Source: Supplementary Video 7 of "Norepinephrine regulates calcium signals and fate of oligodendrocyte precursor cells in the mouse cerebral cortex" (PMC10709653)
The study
The authors image calcium in OPCs and their descendants in mouse cortex (awake mice, acute slices, culture) and test how neurotransmitters and neuromodulators act on these cells.

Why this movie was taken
To examine OPCs away from most other brain cells. OPCs were purified from the cortex of 4-5-day-old C57BL/6N mouse pups, cultured, and given a lentivirus encoding Caprese, a fusion of the calcium sensor jGCaMP8s (brighter when calcium rises; the legend says jGCaMP8f) and the static red protein mScarlet. Left: pseudocoloured sensor signal. Right: average mScarlet image in grey, overlaid with a changing map of active calcium microdomains (CaMs) and their count (#CaMs). Labels mark OPC and OL (oligodendrocyte); the dashed outline is not explained. Two-photon imaging, 3.1 frames/s, played at 75 frames/s. Baseline 0-298 s; phenylephrine (PE, alpha1-adrenergic agonist, 10 µM in the text) from 299 s. The printed clock runs 0-587.52 s. Scale bar 40 µm.

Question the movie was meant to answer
What calcium activity, and where in the cells, is seen at baseline and with PE?

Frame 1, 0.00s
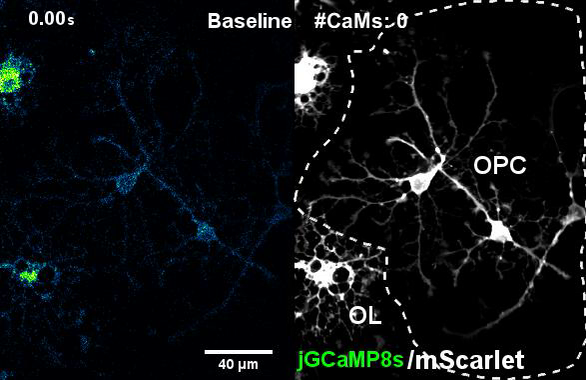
Two stages of the oligodendrocyte lineage share this dish. At least three precursors (OPCs), two of them well filled by mScarlet, send long, tapering, sparsely branched processes from small somata, while the labelled oligodendrocyte (OL) has a dense, lacy network of branches around rounded gaps, the form these cells take when they differentiate without axons to wrap. A second lacy cell at the edge is probably also an OL. The dashed outline takes in the OPCs and leaves out both lacy cells, so it is probably the region analysed.

In cells generally, alpha1-adrenergic receptors couple through Gq and phospholipase C to IP3, which releases calcium from the endoplasmic reticulum. In the brain, noradrenaline could also reach OPCs indirectly, through neurons or astrocytes; purification removes most of those partners, so a response to PE here would favour receptors on the lineage cells themselves. Baseline also tests whether OPCs make local calcium events on their own.

At this instant the OPCs are quiet: jGCaMP8s is faint along somata and processes, and no microdomain is counted. The lacy cells' somata give a stronger sensor signal, but their mScarlet is also very bright, so high sensor expression could explain it as well as raised calcium.

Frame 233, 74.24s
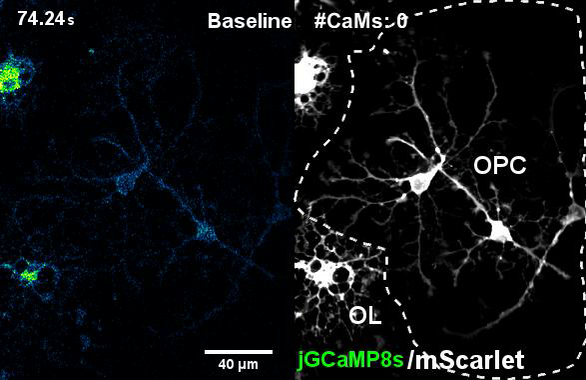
The OPCs stay almost at rest through the first 74 s of baseline, with one brief local event. A single microdomain is counted from 32.0 to 34.6 s on a very fine process near the root of the first labelled OPC's upper processes, about 27 µm from its soma, where jGCaMP8s averages about 1.5 times its usual level. Such a rise is close to noise, so this is probably a weak calcium release, not a certain one. Everywhere else the count stays zero and the sensor is faint along somata and processes. Probably the pumps and exchangers hold cytosolic calcium low, with little IP3 being made and few calcium channels open. Without neurons and most other partners, the cells may also lack the transmitter input that could drive activity in tissue, though this movie cannot test that.

The two lacy cells keep their bright somata without any clear rise or fall. That steadiness argues against a passing calcium transient and fits heavy sensor expression, although persistently higher resting calcium would look the same.

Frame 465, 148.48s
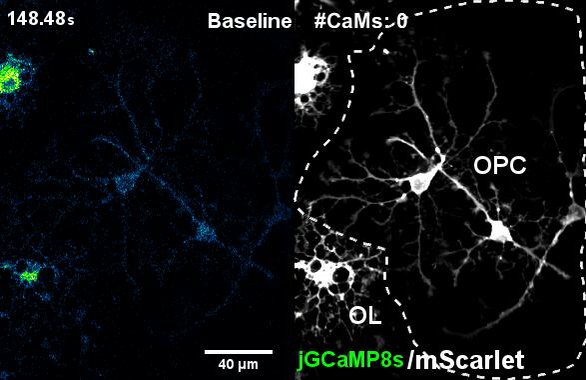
The OPCs make rare, brief local calcium events at several separate places without any transmitter or drug, while somata and thick trunks show no lasting rise. Single microdomains are counted beside the first OPC's descending process (88.3-89.6 s), where the second and third OPCs' processes cross (106.2-108.8 s), and for about 9 s (135.7-144.6 s) on a 12 µm stretch of the third OPC's thin ascending process, some 50 µm from its soma. Each is alone in its turn and the count is zero at 148.48 s, so there is no sign of a cell-wide wave or of one dominant hotspot.

jGCaMP8s in these domains rises only about 1.2-1.4 fold on average, so individual detections remain doubtful. A small spot among the fine processes between the first and second OPCs is more convincing: it jumps about fourfold at 97 s and decays over some 5 s without being counted. Such confinement would fit a small release from local endoplasmic reticulum, or brief entry through membrane channels, cleared by pumps before it spreads. In neuron-free rat oligodendrocyte cultures, similar spontaneous local transients depend on store release and store-operated entry [PMC7438061]; this movie cannot tell.

The lacy cells remain steady.

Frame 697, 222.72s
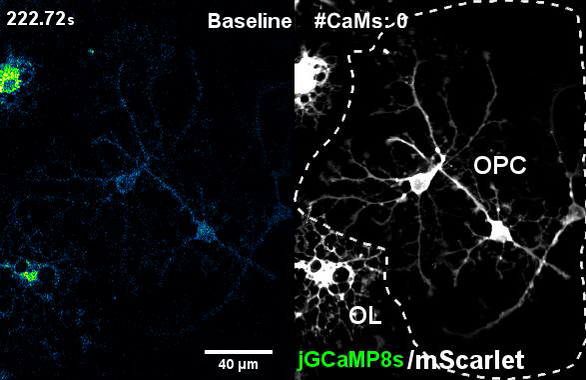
The precursors keep making small local calcium events by themselves, now at more than one site and sometimes at two together. The most convincing site lies in fine branches about 18 µm from the third OPC's soma. It is counted at 160-161 s and again from 193 to 205 s, and at its edge nearest that soma jGCaMP8s rises three- to fourfold at 160 s and two- to threefold several times between 195 and 205 s. This return fits a local hotspot, perhaps endoplasmic reticulum with excitable IP3 receptors or a cluster of calcium channels, that fires, is cleared and recovers. It is not the stretch active at 135.7 s, which lies on a different process of the same cell and is counted again only at 155-156 s, without raw support.

A fine outlying process above the first OPC is active at 166-172 s and again around 200-206 s, a tiny site between the cells at 191-195 s, and a thin process beside the first OPC at 216-218 s. These rise about 1.5-2 fold and remain individually uncertain. Two microdomains coexist briefly between 193 and 205 s; the count is zero at 222.72 s.

The OPC somata and thick processes show no lasting rise, and the lacy cells remain steady.

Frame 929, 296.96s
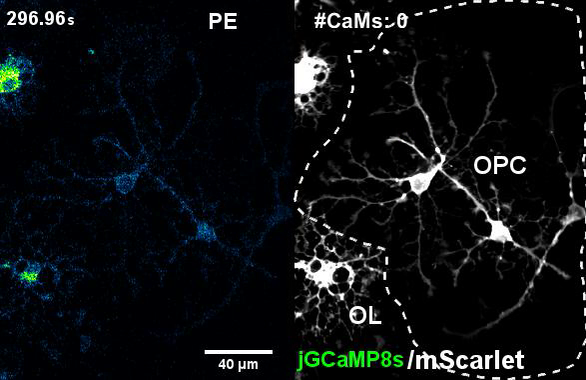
The precursors end the drug-free baseline with sparse, scattered calcium events. The thin ascending process of the third OPC is counted again from 248.3 to 259.8 s, in the same stretch as before, but with an average sensor rise of only about 15%. The base of the first OPC's hooked process follows for a single sample at 275.2 s, and the outlying fine process above that cell from 276.5 to 282.9 s, where jGCaMP8s rises about 1.7 fold. Over the whole baseline, microdomains appear at about nine sites belonging to more than one OPC, in roughly a quarter of sampled moments, and never more than two at once. So local release does occur without added transmitter, but it is small and does not recruit neighbours. Some detections may still be noise crossing threshold. OPC somata stay flat, and the lacy cells stay steady.

The PE label is on from 294.4 s, slightly before the stated 299 s, and no OPC has responded at 296.96 s. This says nothing yet about alpha1 receptors: the drug has probably not reached them at full concentration, and Gq signalling then needs time to build IP3 and release stored calcium.

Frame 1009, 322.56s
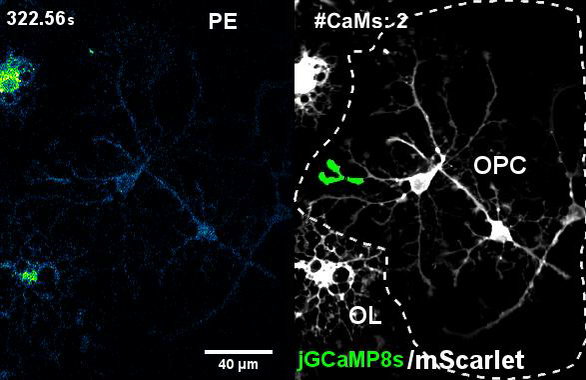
The first labelled OPC probably now begins to answer PE, starting partway along one process rather than in its soma or at the tip. No microdomain is counted through 313.60 s; at 318.72 s one appears about 38 µm from the soma, where jGCaMP8s jumps to three to four times its baseline, far above any domain-wide rise before the drug. By 322.56 s the map adds the forked tip, about 50-60 µm from the soma, but the sensor there rises only about 1.3-fold. So the release is strong in a stretch of about 15 µm and reaches the tip weakly, if at all.

The delay, about 20 s from the stated drug time and 24 s from the label, would fit drug arrival plus Gq-driven IP3 build-up and store release. This mid-branch patch may hold the most excitable stores, or thin processes, with little volume per membrane area, may reach the release threshold first.

The somata, the other processes and the sites active at baseline show no response, and the lacy cells stay steady. One branch could still have fired spontaneously or been disturbed by solution flow, so the link to PE needs more sites to follow.

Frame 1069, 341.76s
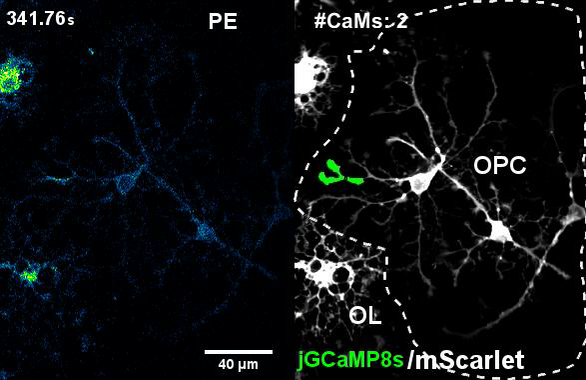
The first labelled OPC fires the same outer process a second time, so its response is now a repeating local calcium signal. Both neighbouring sites are still counted at 325.12 s, off by 328.96 s and on again by 341.76 s, a repeat within about 20 s. jGCaMP8s shows where it starts: at 341.76 s the mid-process stretch is about five times its baseline while the last 5-10 µm at the tip have barely risen, and the soma and other branches stay dim. The same patch led the first firing, which makes a detection error unlikely and marks it as this branch's initiation site.

Repetition at a fixed site fits IP3 receptors that release store calcium, close as calcium builds up, and reopen once pumps have cleared and refilled the store. Sustained alpha1-Gq signalling could drive such cycles, and the return makes a single disturbance by solution flow less likely.

One tiny microdomain at 334-335 s, between the second and third OPCs, is the same speck seen at baseline around 191-195 s; it is only a few micrometres wide and may be spontaneous or noise. With one convincing branch, the link to PE remains tentative. The lacy cells stay steady.

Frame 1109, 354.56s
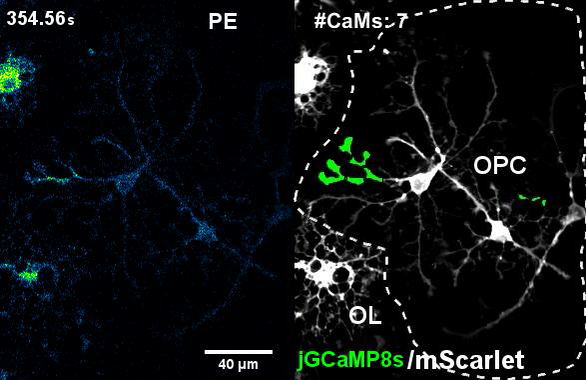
The first labelled OPC now spreads its calcium signal through a whole outer arbor, outward in both directions from the mid-process patch. After a partial dip at 344.3 s, the sensor there recovers by 345.6-346.9 s; by 348.2-349.4 s the signal has reached the forked tip on one side and the branch point on the other. The base of the sister branch follows, brightening from about 351 s, and its far end is counted by 352.0 s. The front advances roughly 10 µm each way in about 2.5 s, near 4 µm/s, which is the pace expected if calcium freed at one site opens the next.

Calcium-triggered opening of neighbouring IP3 receptors, primed by alpha1-Gq signalling, would probably support such relayed spread. Diffusion from one very strong source could carry part of it, and separate sites crossing threshold in turn could mimic it.

The signal stops short of the soma, fading about 15-20 µm from it, perhaps because the thicker trunk dilutes calcium or has less excitable stores. Tiny new microdomains in fine branches between the second and third OPCs at 354.56 s include one with a small raw flash; the lacy cells remain steady.

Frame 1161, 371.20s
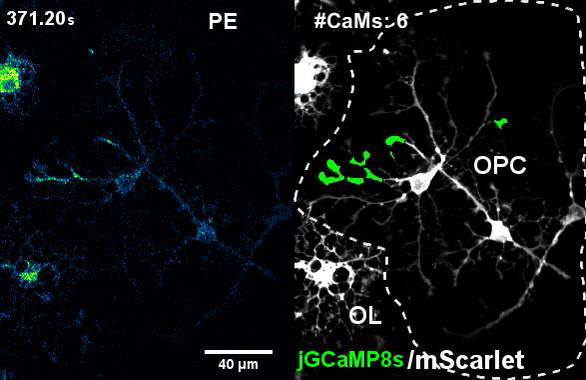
The response has now spread to a second precursor, which strengthens the link to PE. In the second labelled OPC, calcium rises first partway along one branch, about 25 µm from the soma, at 358.4-359.7 s. It peaks there at about four times baseline at 361 s, touches the inner stretch only weakly, and reaches the branch's end by 363.5 s. It then ends first on the soma side and is gone by 368.64 s. Like the first OPC, this cell starts in mid-branch and relays mainly outward, so both somata are bystanders. Its process on the far side also fires, rising about twofold. Both OPCs may be responding separately through their own alpha1 receptors, although a signal passing between them is possible.

The first OPC keeps most of its outer arbor active, probably through continued IP3 production or calcium entry, and now recruits its hooked process, whose outer part brightens at 371.20 s. Activity was counted briefly at the hooked base (357.1 s) and the trunk beside the soma (358.4-362.2 s), with weak brightening, so the earlier stop short of the soma was not a fixed barrier. Neither soma is counted as active, and the lacy cells stay steady.

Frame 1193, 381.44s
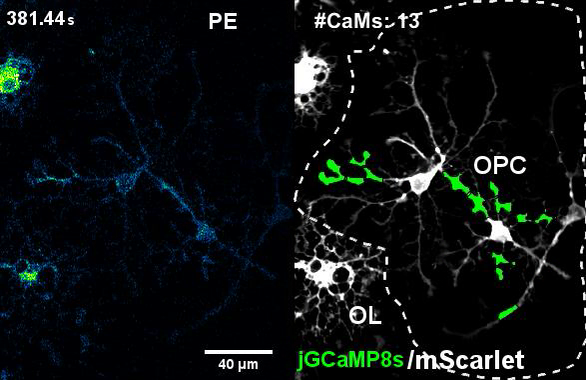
The second labelled OPC now becomes a main responder, firing in branches on several sides of its soma rather than along one path. At 375.04 s sites switch on in opposite branches, one short branch rising more than fourfold, while the end of the thick process near the first OPC is active; the count climbs from 6 to 16 by 380.16 s. This scattered start argues against a single wave from the first cell and fits bath-applied PE raising IP3 throughout the arbor, with separate release sites reaching threshold at different times.

One fine branch activates from its outer part inward. The thick process falls silent near the first OPC by 377.60 s, then fires again from its middle stretch at 380.16 s and extends toward the first OPC by 381.44 s, with clear jGCaMP8s brightening. Thick processes can therefore respond too, though neither soma is counted.

The third OPC joins in: an outer stretch of its long process, about 60 µm from its soma and away from the other cells' processes, brightens threefold at 380.16 s and fades within a few seconds. The first OPC keeps its outer arbor active while its hooked process shuts off, so branches recover independently. The lacy cells stay steady.

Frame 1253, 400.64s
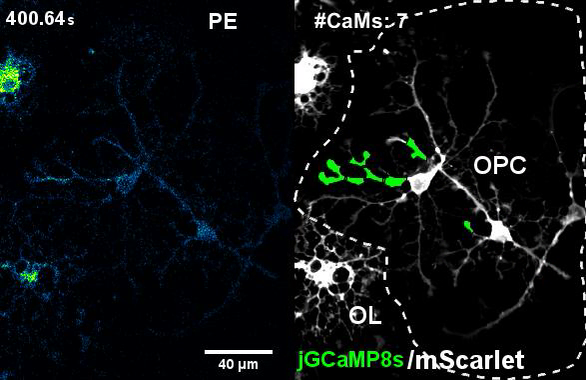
The two precursors now respond to PE with different rhythms: the first OPC sustains its signal while the second fires a burst and goes nearly quiet. The thick process between them is still active at 384.00 s and silent by 387.84 s. Activity then appears where the second OPC's far process crosses the third's, with threefold jGCaMP8s brightening beside the crossing at 387.84 s, and is gone by 394.24 s, leaving one small site beside the second soma. At 394-396 s the third OPC's thin ascending process also fires, in the stretch that was active during baseline, this time about twofold.

In the first OPC, the mid-process patch stays about five times above baseline almost throughout, while the forked tip waxes and wanes around it, lowest near 385 s and highest near 396 s. The trunk right up to the soma is active from 386.6 s, where it had earlier been only brief. The base of its hooked process switches on, off and on again. Neither soma is counted.

With PE presumably still present, the second cell's quiet could reflect partly emptied stores or IP3 receptor inactivation, while the first cell's raised level might need continued release or store-operated entry. Different receptor numbers could also explain the contrast. The lacy cells remain steady.

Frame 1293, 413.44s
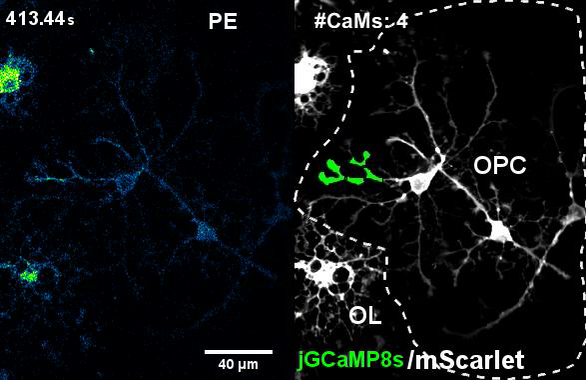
The first OPC's long calcium elevation sags and is renewed, and its branches cycle at their own pace. From about 397 s the arbor fades; at 403.20 s the branch point and sister branch are near baseline, while the mid-process patch has fallen only by half, to about 2.5 times baseline. One sample later, at 404.48 s, that patch is back above five times baseline and the outer sites are counted again, without the trunk. The map's complete gap is therefore a threshold effect, but the dip and sudden renewal are real. They fit a fresh IP3-driven release from a branch still primed; in human OPCs other Gq agonists also evoke repeated calcium release supported by store-operated entry [PMC9007940].

The hooked process follows its own course. Its base brightens almost threefold at 408 s and fades as the outer part peaks at about 411 s, so the signal travels outward, before the whole process is off at 413.44 s. Small sites on two other fine branches come and go with weak raw support.

The second OPC loses its remaining sites by 407.04 s and stays quiet, perhaps while its stores or receptors recover. Neither soma is counted, and the lacy cells remain steady.

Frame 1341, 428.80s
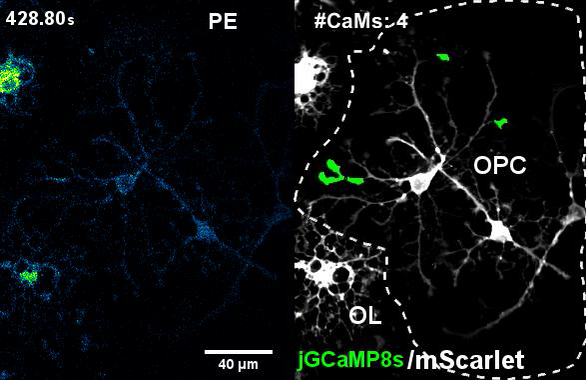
The second OPC now fires again after more than 10 s of quiet, so its earlier shutdown was a pause rather than a lasting loss of response to PE. Two separate branches are active at 421.12 s. One briefly extends its activity inward toward the soma at 422-424 s, keeps its mid-branch site going to a second peak near 426 s, about 2.5-fold, and is off by 428.80 s. This mid-branch site also led the earlier event. Refilling stores and recovering IP3 receptors, with IP3 production continuing, would fit such a restart.

The first OPC's arbor dips once more at 416 s, recovers to about six times baseline by 418.6 s, and then shrinks toward its initiation patch: the sister branch is off by 418.56 s, the branch point by 428.80 s, and the forked tip, though still counted, has nearly faded. The mid-process patch alone still brightens strongly, about fourfold, so it probably has the lowest release threshold.

Two small sites on fine upper processes are also on; the one on a twig of the first OPC's upper process rises about twofold and is probably real. Neither labelled OPC soma is counted, and the lacy cells stay steady.

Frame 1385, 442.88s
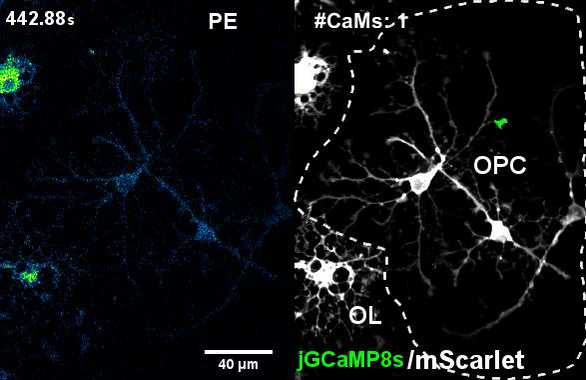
The precursors' PE response falls to its lowest level since the first OPC's arbor became continuously active, after one more brief round in several branches. In the second OPC, a short branch fires strongly, its outer site leading at 432.6 s and peaking near sixfold, its inner site following about 1 s later at fourfold. A branch on the opposite side starts by 437.76 s, just as the first ends, and all are off by 442.88 s. This staggering again fits separate release sites cycling on their own rather than one cell-wide wave. The hooked process's base and the crossing of the second and third OPCs' processes also flash at 430-431 s.

The first OPC's forked tip is off by 433.92 s; the middle patch, fivefold at 430 s, decays to baseline by about 436 s. Activity thus ends where it first appeared, probably in the branch's most excitable store.

Two fine upper sites also fire, each reaching about fourfold at 433-435 s, and the twig of the first OPC's upper process repeats near 440 s and is the only microdomain left. Both cells may be depleting stores or desensitising their receptors, although earlier pauses reversed. The lacy cells stay steady.

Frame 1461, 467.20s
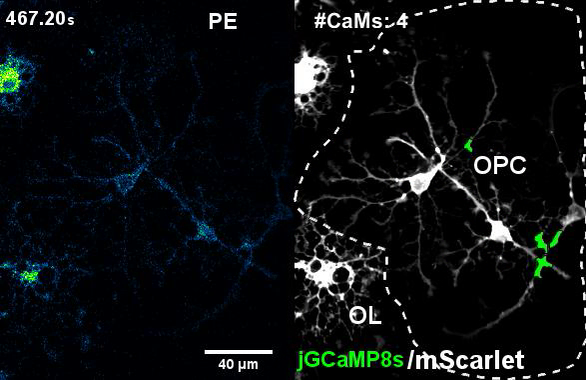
After a lull, the precursors' PE response resumes, now strongest where the second OPC's far process crosses the third's. The microdomain count is zero from 446.72 to 453.12 s, but the cells are not fully silent: a fine process running alongside the thick one flashes about fivefold at 446.7 s and fades by 452 s without being counted. Scattered small sites follow at 454-461 s, including the twig of the first OPC's upper process (about threefold), an outer stretch of its lower branch (more than twofold at 458-461 s) and, weakly, the short branch by the second soma.

By 467.20 s three neighbouring microdomains occupy the crossing, and jGCaMP8s brightens there up to threefold and toward the third OPC's soma. This crossing last fired at 430-431 s, so recovery after about 36 s again argues against lasting desensitisation or store depletion. Signalling between the cells at this contact is possible, but each could be responding through its own receptors, and the overlap hides which process leads.

The first OPC's once-dominant arbor does not resume, although other branches of that cell do fire, so recovery differs between branches as well as cells. No soma brightens, and the lacy cells stay steady.

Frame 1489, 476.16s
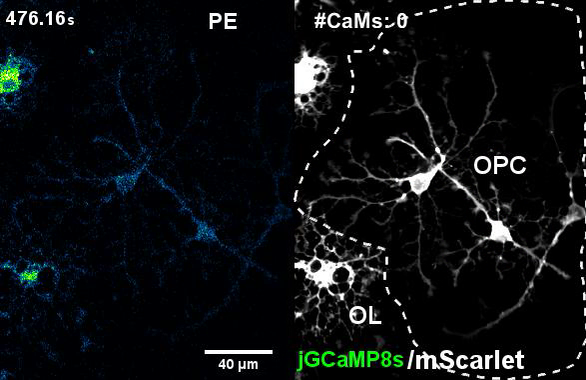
The calcium burst where the second and third OPCs' processes cross now ends piece by piece, and the precursors fall silent again with PE presumably still present. The part at and beyond the crossing is off by 469.76 s, the stretch toward the third OPC's soma by 473.60 s, and the piece on the second OPC's side lasts until at least 474.88 s, leaving a count of zero at 476.16 s. That last piece does not simply decay: after falling from threefold to near baseline by 471 s, it brightens again to about twofold at 472.3 s and then fades. One site can therefore release twice within about 5 s while its neighbours have already stopped, which fits local differences in release or recovery more than slow clearance alone. This would also fit two cells responding separately, though the overlap still hides ownership.

The site on the fine upper process also stops by 473.60 s. No OPC soma brightens, and the lacy cells stay steady. Earlier silences reversed, so this one need not mean desensitisation.

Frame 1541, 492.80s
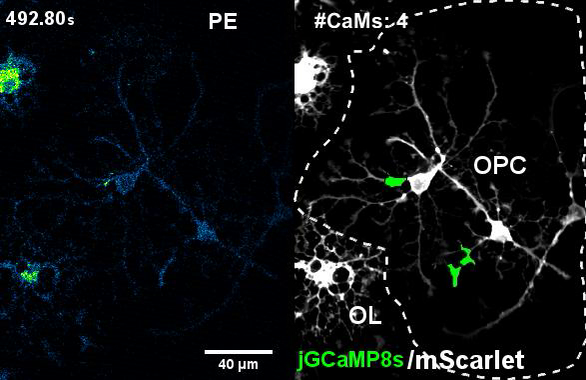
The precursors come out of silence again, and the third OPC repeats a response of its own. At 481.28 s activity returns at the crossing, weakly, and also farther out on the third OPC's long process, where no second-cell process overlaps. jGCaMP8s brightens more than threefold along that outer stretch at 483.84 s, the same place that fired during the main burst, and both sites are off by 487.68 s. The stretch between them is never counted, so two separate release sites fit better than one continuous wave, although a weak linking signal could be missed. Fine twigs between the second and third OPCs then flash several-fold from about 485 to 493 s, though only a speck of this is counted.

By 492.80 s the other two cells rejoin at once. The second OPC fires two neighbouring sites on a branch, the outer one leading with an almost threefold rise, and the first OPC fires the trunk of its earlier arbor beside the soma, with a small, bright jGCaMP8s flash. Release can now start there without the outer sites, perhaps because those have not recovered. Three cells restarting almost 200 s into PE fits ongoing alpha1-Gq drive. Neither labelled soma is counted, and the lacy cells stay steady.

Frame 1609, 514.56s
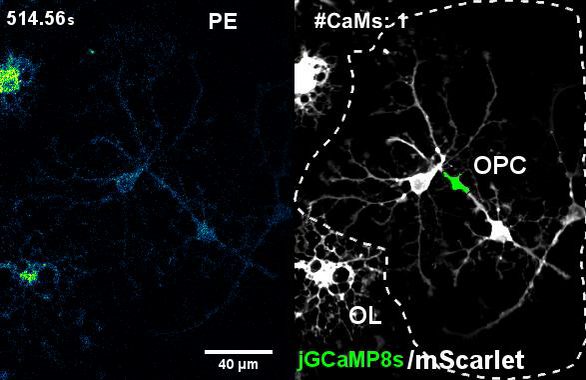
The precursors' PE response is now breaking up into brief, isolated events separated by silence. In the first OPC, the site beside the soma is off by 496.64 s, when the base of its hooked process fires instead; that too is off by 500.48 s. Its jGCaMP8s flash is a speck smaller than the mapped microdomain, resembling the previous flash beside the soma. Both fit puff-like release from a small receptor cluster that fails to recruit its neighbours, unlike the earlier arbor-wide spread, perhaps because stores are partly drained or Gq signalling is weakening. The second OPC's paired sites end by 500.48 s, the outer one last.

No microdomain is counted from 500.48 s until a single weak sample at 509.44 s, on the outer part of the second OPC's far process beyond the crossing. At 514.56 s one returns on the thick process between the two cells, at the end near the first OPC, where it also fired during the main burst. Raw brightening there is weak, so this restart is tentative. Neither labelled soma is counted, and the lacy cells stay steady.

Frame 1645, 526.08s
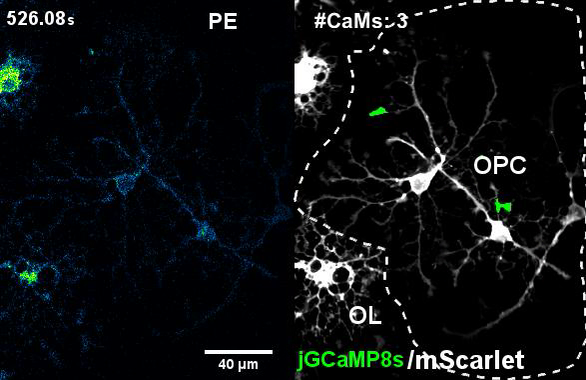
The first OPC's response shifts to its thinnest branches, with several separate sites firing and no arbor-wide wave. The thick-process site lasts until at least 517.12 s and is off by 518.40 s. By then a thin side branch of an upper process is active at its outer end, where jGCaMP8s peaks almost fivefold at 519.7 s; a neighbouring site closer to the parent process peaks about 1 s later, at about half that height. So the signal starts at a distal patch and weakens as it runs inward. Both sites end by 524.80 s, and the outer one fires again at 526.08 s, more than threefold, having returned to baseline in between.

Ongoing IP3 production could keep such tips near their release threshold while larger branches recover; the clear fall and second rise argue against a signal merely hovering near the detection limit. Two other fine upper sites also come and go with weaker raw support.

At 526.08 s the second OPC rejoins with one small, weak site on a branch beside its soma. The soma itself stays at its usual level, so there is no sign of cell-wide release. The lacy cells stay steady.

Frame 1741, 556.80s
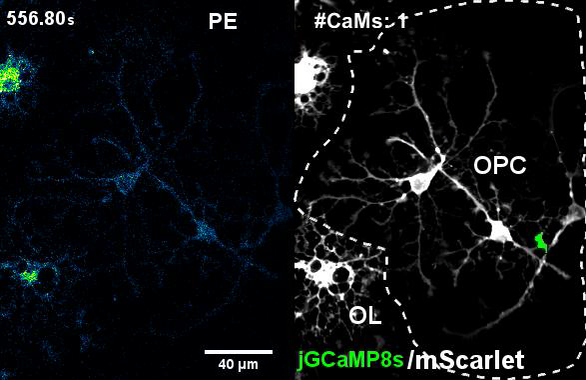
The precursors' PE response has nearly run down: the OPCs pass through the longest silence since the first OPC began firing. The side branch of the first OPC and the small site beside the second soma end by 531.20 s, as does a brief return, at 527-529 s, of the branch near the third OPC's soma that was active at baseline. The microdomain count is then zero in all samples, about 1.3 s apart, for some 25 s, so only very brief events could have been missed.

At 556.80 s one microdomain returns in fine branches beside the crossing of the second and third OPCs' processes, a region that fired in earlier bursts and, at the crossing itself, once during baseline. jGCaMP8s rises there only about 1.5-fold, so this restart is tentative, and the overlap hides which cell owns it.

Longer gaps and single-site events fit alpha1 receptor desensitisation, falling IP3 or partly drained stores; the movie cannot separate these, and a drop in drug concentration is not excluded. Activity is now as sparse as at baseline. The lacy cells stay steady.

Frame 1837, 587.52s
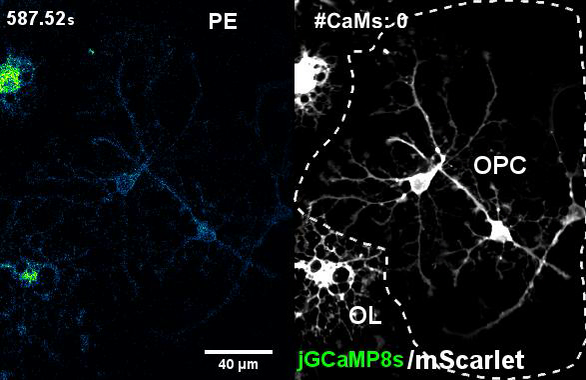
The precursors end the recording close to rest, while the labelled oligodendrocyte's territory gives its first clear calcium signal. In the OPCs, the site beside the crossing is off by 559.4 s. One small microdomain follows at 569.6-570.9 s on the same very fine process near the root of the first OPC's upper processes that was counted about 32 s into baseline, rising about twofold, and the count is then zero through 587.52 s. This favours a response that runs down over about four minutes, probably through alpha1 receptor desensitisation, falling IP3 or drained stores, back to occasional events that may be spontaneous. Earlier silences reversed, so it may not be permanent.

In the OL's outer network, about 40 µm from its soma, jGCaMP8s rises from about 570 s to two- to threefold, dips near 580 s, and rises again to about 3.5-fold, still high at the end. No such rise occurred there earlier, and the OL soma does not follow. More than 270 s after PE, this could be a late response or a spontaneous local event; it lies outside the outline, so it is never mapped.

Over the whole movie, baseline gave rare, weak events at scattered sites, whereas PE was followed by stronger, asynchronous, repeating microdomains in the processes of three OPCs, with no soma counted. That fits alpha1 receptors on the precursors themselves, although without an antagonist or vehicle test here, solution effects and signals from neighbouring cells remain possible.

